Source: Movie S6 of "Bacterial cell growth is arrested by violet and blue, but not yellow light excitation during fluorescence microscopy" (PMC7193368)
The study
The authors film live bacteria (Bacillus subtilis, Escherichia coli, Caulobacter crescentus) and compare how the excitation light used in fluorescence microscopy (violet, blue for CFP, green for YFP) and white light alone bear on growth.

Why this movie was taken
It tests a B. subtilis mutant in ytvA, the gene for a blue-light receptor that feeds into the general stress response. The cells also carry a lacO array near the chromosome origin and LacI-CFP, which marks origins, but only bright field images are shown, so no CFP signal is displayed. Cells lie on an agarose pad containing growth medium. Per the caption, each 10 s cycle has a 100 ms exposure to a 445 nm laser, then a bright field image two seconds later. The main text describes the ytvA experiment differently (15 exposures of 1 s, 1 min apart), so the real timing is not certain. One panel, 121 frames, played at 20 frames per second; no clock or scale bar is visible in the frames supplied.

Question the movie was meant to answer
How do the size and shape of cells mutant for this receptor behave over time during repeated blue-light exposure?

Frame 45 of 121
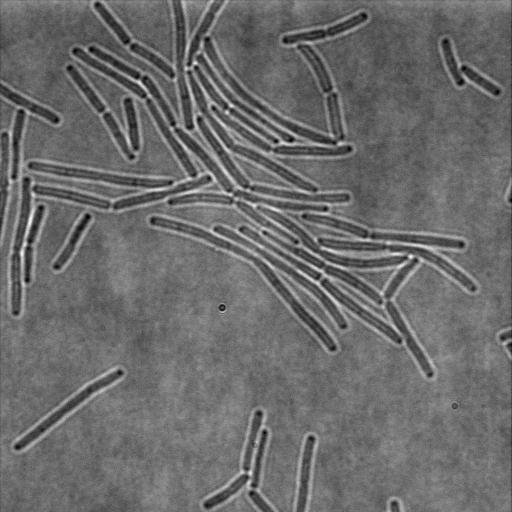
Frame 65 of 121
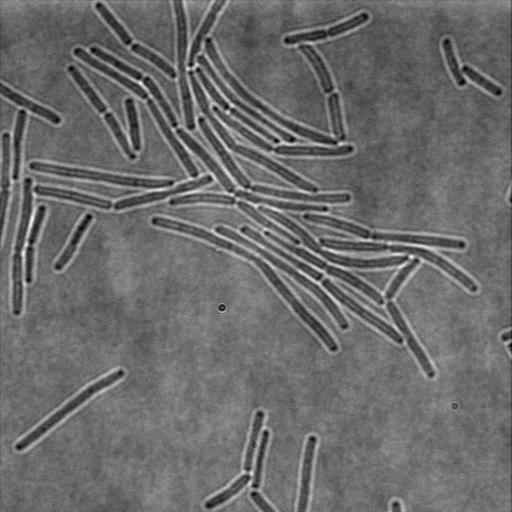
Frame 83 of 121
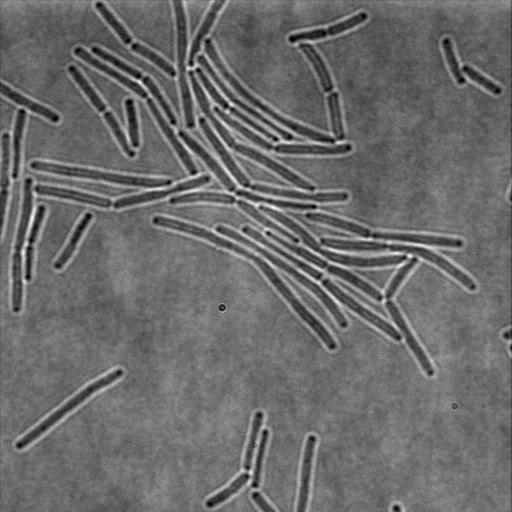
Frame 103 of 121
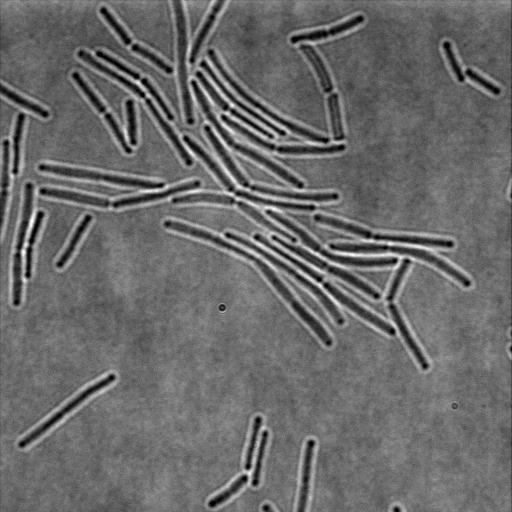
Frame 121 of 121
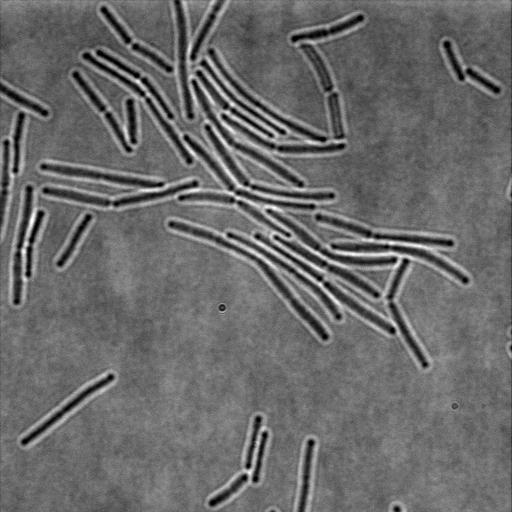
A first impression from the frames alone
Arrest comes long before a delayed, abrupt, cell-by-cell contraction. Seen: rods do not elongate in the early frames and creep shorter by about 1% up to frame 65. From about frame 73 individual rods shorten and darken, each mostly over a few minutes at the caption's 10 s cycle; by frame 103 nearly all have done so. Rods remain rod-shaped, with no ghosts or bulges. Established: turgor stretches the wall, so losing turgor shortens a rod. Inference: growth arrest and turgor loss may be separate failures, the second set off when accumulated photodamage or energy depletion passes a cell-specific threshold. It occurs without YtvA. Contraction is unusual because it is neither simple stasis nor lysis, and the background does not predict it.

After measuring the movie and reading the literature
Blue-lit bacteria stop growing, then later shrink
In this movie, bacteria lacking a blue-light sensor show no growth from the first frames under repeated blue flashes, and after a long pause all 33 tracked rods or rod pairs shorten, typically by about 14%; the paper itself already reports arrest followed by shrinkage.

The first reader saw something real. I tracked 33 pole-to-pole segments through all 121 frames. Growth is absent from the start: over frames 1-25 length changed by +0.07 +/- 0.34 % per 60 frames, against +4.7 in the white-light control S1 and +6.0 in the 514 nm control S4. Length crept down to 0.986 by frames 67-73. Rods then shortened faster, with onsets between frames 72 and 101, about 13 frames each, to a median 0.857. All 33 lost more than 4% and 29 lost more than 10%; four (S1, V1, W1, AA) lost less. The densest rods were not measured.

This is not an optical effect. Length loss scales with cell length (r=0.94), darkening and shortening share their timing, background is steady, and contracted rods lie beside uncontracted ones. 'Abrupt, cell by cell' needs softening: half-times cluster between frames 88 and 95, and some segments took over 30 frames.

The order repeats under the same laser in cells with the receptor. In S2, 3 of 3 usable segments fell to 0.86-0.94. In S3, 1 of 8 clearly contracted, 4 shortened slightly and 3 hardly changed before the film ended. In S1 (8 of 8) and S4 (3 of 3) segments lengthened. S1/S3 and S4/S2 look like the same fields filmed in turn, which argues against drying, though elapsed time is confounded with blue light.

The cause is untested. Loss of turgor is the best reading, because a relaxing wall shortens in proportion and the cell becomes denser, but no potential, permeability or osmotic measure was made, and narrowing could not be resolved. Nor do the data show two failures: creep and darkening begin well before the fast phase. Timing did not depend on cell length, starting darkness or position, and end-to-end pairs were not significantly alike (p=0.23), so a cell-specific threshold has no support. The paper states that cells shrink 90-120 min after one 15 s dose of 405 nm; I viewed that movie but did not measure it.

The paper already reports the finding. For this movie it says growth 'arrested and some cells began to shrink', and it infers general damage from shrinkage. Figures 1-3 show related experiments but not these cells. What remains is a quantitative correction: shrinkage in every tracked segment rather than some, and arrest from the first frames. Elsewhere, blue light inactivates S. carnosus without evident lysis.

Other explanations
1. One accelerating decline, not two failures (about 50% within the turgor-loss account). For: creep and darkening precede the fast phase. Against: nearly constant length for about 70 frames first. No formal model comparison was made.
2. Pad drying or rising osmolarity (about 10%). For: no unexposed cells on this pad; S2 and S3 appear to have been filmed after S4 and S1, so elapsed time and blue light are confounded there. Against: growth before but not after blue light in what look like the same fields; no significant spatial trend (x rho -0.31, p=0.08; y p=0.66; radius p=0.58; quadratic surface R2 0.17); side neighbours no more alike than chance (p=0.66). The x trend is borderline.
3. Focus or display change (under 2%). Against: mixed rods in the same frame, shortening proportional to length.
4. Enzymatic wall remodelling with turgor intact (about 8%). Against: about 2 min course and darkening. Not tested.
5. Signal passed between touching cells (under 5%). End-to-end pairs 5.5 v 6.4 frames expected, p=0.23 (13 pairs); side pairs p=0.66 (22 pairs). A weak link between sisters is not excluded.

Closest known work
Nearest: PMC7193368 (source paper, opened and read): same movie, arrest then shrinkage, YtvA not required. Left as new: only the numbers for S6 (33/33 segments, median 14%, onset frames 72-101, no growth before).
PMC8005082 (opened, passages): 405/450 nm inactivation of Staphylococcus carnosus and Pseudomonas fluorescens; propidium iodide uptake pronounced only in P. fluorescens at 405 nm, no obvious lysis by TEM, depolarisation discussed. Same: killing without lysis. Differs: species, and no cell-length time course in the passages read. It neither shows nor excludes turgor loss.
Not opened, abstracts only: PMC5068139 (405 nm membrane damage in E. coli and S. aureus), PMC8418109 and PMC3325977 (E. coli length or volume in hyperosmotic shock).

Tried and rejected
Focus, display, drift and splicing artefacts: rejected. Spatial pattern of timing: not significant, x trend borderline at p=0.08. Sister-like synchrony: looked promising by eye, but geometric pairing gave p=0.23 (length), 0.18 (darkening), 0.11 (onset), so dropped. Cell length or starting darkness predicting timing; starting darkness predicting final length (p=0.54): none. Width: unresolved. Badly tracked and left out of counts: B, F, K in S2; B, K in S4; c in S1 and S3; S2 B read 1.03 at the end, which if true would oppose contraction. S7 length was not measured. Eight or more searches for earlier work found light-driven B. subtilis shrinkage only in the source paper (also 23, 24, 28, 29, 33-37); several came back off topic, so absence is weak evidence.

